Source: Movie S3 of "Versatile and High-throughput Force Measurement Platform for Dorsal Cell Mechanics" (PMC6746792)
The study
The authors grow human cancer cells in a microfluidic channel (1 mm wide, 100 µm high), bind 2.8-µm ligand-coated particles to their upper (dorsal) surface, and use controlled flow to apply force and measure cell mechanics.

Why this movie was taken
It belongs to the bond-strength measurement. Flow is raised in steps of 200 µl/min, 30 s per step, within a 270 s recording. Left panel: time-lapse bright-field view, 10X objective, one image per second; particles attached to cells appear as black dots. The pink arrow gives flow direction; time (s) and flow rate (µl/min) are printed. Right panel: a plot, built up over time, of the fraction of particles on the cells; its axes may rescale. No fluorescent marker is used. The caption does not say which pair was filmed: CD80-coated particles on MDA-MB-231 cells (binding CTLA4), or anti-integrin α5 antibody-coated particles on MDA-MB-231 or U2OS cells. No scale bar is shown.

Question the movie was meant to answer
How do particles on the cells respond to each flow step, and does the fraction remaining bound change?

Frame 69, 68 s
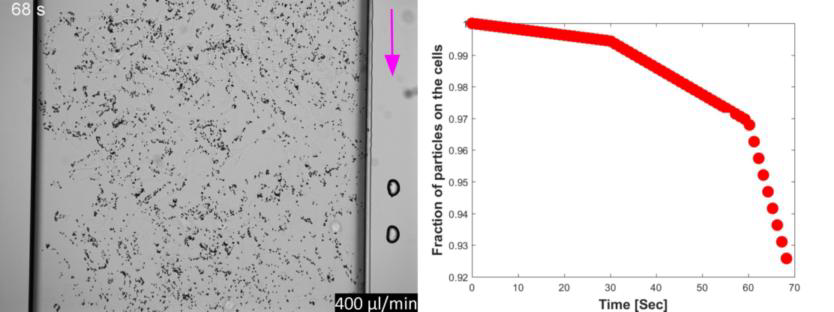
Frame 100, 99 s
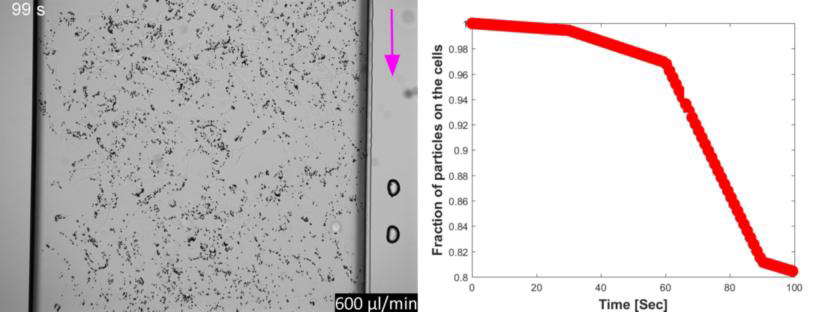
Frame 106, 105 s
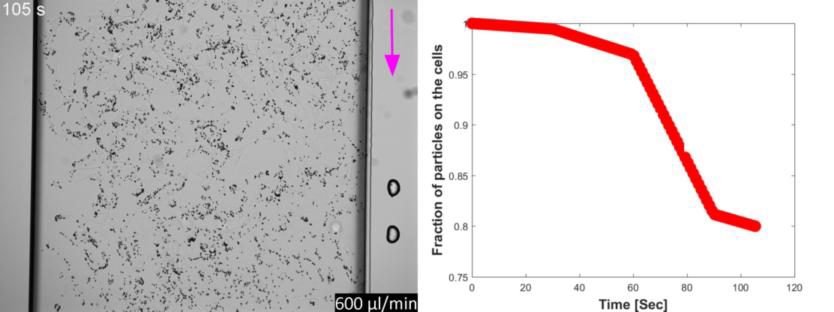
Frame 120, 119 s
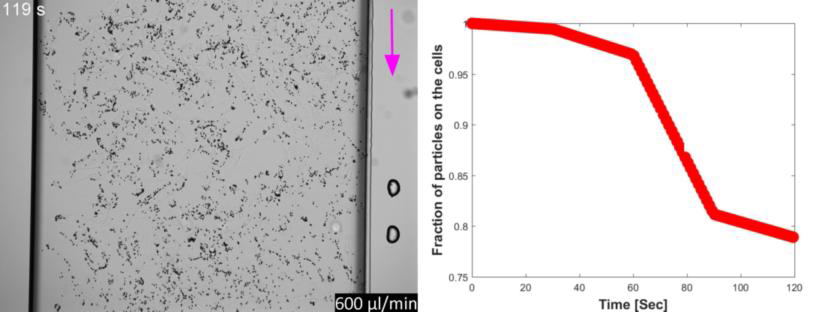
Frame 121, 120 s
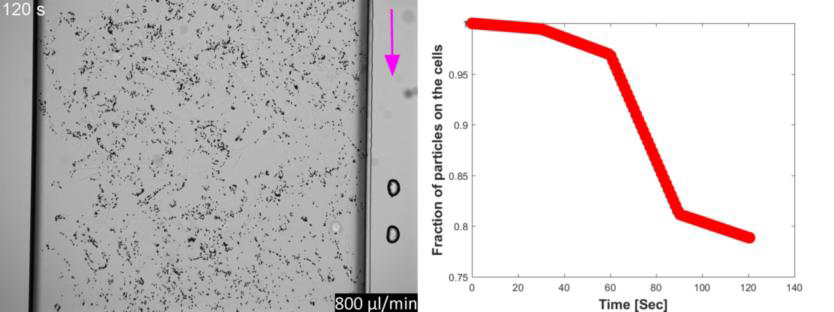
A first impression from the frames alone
Beads leave in brief bursts, each with a shared downstream lurch, out of step with the printed flow. Seen in the frames, as measured in the notes: most of the loss in summed bead darkness comes at 59-63 s and 66-70 s. Smaller drops follow at 79-82 s, 93-94 s and 111-113 s, with long quiet spells between. Two large bursts share one setting. The first begins about a second before the printed 400 µl/min, and the 600 µl/min burst comes 3-4 s after its setting. Established: bond lifetime depends on force, so a short surge can decide which attachments fail. Inference: the cells probably respond to real flow transients (pump or tubing compliance) or to loading rate, rather than to the nominal plateau. A yield-like, cooperative failure of attachments is possible, but the field-wide synchrony favours a hydrodynamic cause.

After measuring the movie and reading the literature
Beads tear off in bursts as flow lurches
In one movie, beads pulled by flow left the cells mostly in a few bursts lasting one to four seconds, each with a small downstream jerk across the whole channel, although the printed flow was constant; an unsteady flow is the likely but unmeasured cause.

What cannot be tested comes first: flow and pressure were not recorded, so the cause of these bursts is inferred, and there is one movie of this assay.

The experiment raises flow every 30 s to find the force that pulls coated beads off cells, taking force as constant within a step. In the frames, loss is not smooth. Of 198 linked-bead losses between 57 and 89 s, 162 fall in seven seconds: 60-62 and 67-70 s. Summed darkness, which needs no tracking, shows the same steps, and artificial lurches do not create false losses (1 of 1075). The first reader was right about the bursts. The first one, however, starts with the printed change to 400 µl/min, not before it.

Each large burst comes with a downstream shift of about 0.1-0.3 px per second in 36 of 36 patches, while marks outside the channel stay still. Cells and remaining beads move together, so the stage did not jump. In both quiet windows tested at 400 µl/min, all 36 patches then drift back upstream, which suggests that the load fell. That is not general: of 11 quiet windows, 3 recoil, 3 show no clear drift and 5 drift forward. In particular, there is no recoil after the 94 s burst. Recoil at 72-78 s could also come from cells unloaded by losing beads.

An unsteady syringe-pump line is the best explanation, about 75%; the rig used a 60 mL syringe and silicone tubing. Open-loop syringe pumps are known to give slow drift with rapid displacements and slow steps (PMC5378403; PMC10007838). Against a simple pump cycle, pulse volumes are not constant. Movie S2 does not confirm a shared spurt (r=0.25, inside the null) and shows no plateau recoil.

There is also a local part. In two of three bursts, neighbours are lost together about twice as often as shuffled beads, even when crowded beads are removed, and this ends beyond 10 px. Differences between cells, collisions or cooperation would all do this.

The paper reports the sharp drop at 400 µl/min, reads it as about 640 pN and plots a point every 30 s. The movie's curve is straight lines between such points, so it hides the bursts. If flow overshot, the 640 pN value is too low; if flow was only late, it is not. The movie cannot decide. What remains new is modest: one documented case, useful as a warning for this assay.

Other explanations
1) Cooperative or cell-by-cell failure as main cause under steady flow, about 15%; as a contribution, likely. For: neighbours go together more than locally shuffled beads: within 8 px, 38 pairs vs 17.6 (burst 2), 8 vs 3.3 (burst 1), 1 vs 0.7 (burst 3). It survives removing crowded beads at 5-10 px: 14 vs 6.6 (p 0.008), 6 vs 2.5 (p 0.024), 1 vs 0.6; gone at 10-20 px (20 vs 19.1 in burst 2) (several tests, uncorrected). So crowding alone does not explain it. Shared cell properties or bead-on-bead collision fit as well as cooperation. Against as main cause: remaining beads lurch too, and losses are spread across the whole field. 2) Recoil because lost beads unload their cells: possible for 72-78 s (after 114 losses); poor for 83-92 s (19 losses) and 156-159 s (hardly any). Untested per cell. 3) Stage or focus jump <2%. 4) Tracking/compression artefact <3%. 5) Overlay clock not tied to the pump, about 10%: does not explain two large bursts in one setting. 6) Active cell pulling, <5%: no recoil in 5 control windows.

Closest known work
Nearest: PMC5378403 (opened, passages): open-loop syringe pump gives slow drift with periodic rapid displacement of a laminar interface and long response times; same kind of unsteady flow, no cells or bonds. PMC10007838 (opened, passages): syringe pump 8-20x more uncertain than pressure control in stepped flow; oscillation and slow response; no adhesion. PMC11592243 (opened, passages): stepped syringe-pump shear detachment of Dictyostelium at 8 s frames; burst timing not found in the passages read. PMC7231304, PMC7281095, PMC10673418, PMC10557764: abstracts only. What is left as new: one example of the loss in a bead-rupture run concentrated in lurch seconds while the shown curve is straight. Ten searches are the ceiling and six were made, so absence in print is not established.

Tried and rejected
General recoil between lurches: my first windows were hand-picked; the systematic list gave 3 of 11, so the claim is withdrawn as a general sawtooth. S2 as a weak repeat: not significant, withdrawn. Channel width as a pressure gauge: dominated by drift and noise. Fixed pumped volume per pulse: means 60-128 µl per setting from 400 up, rejected. First tracker lost many beads in the first frames, replaced. LoG peak count shows the 67-70 s loss clearly but smaller ones poorly and even rises at 79-80 s as clusters break up. Linked survival ends at 0.64 against the plotted 0.73, so I trust timing, not absolute fractions.

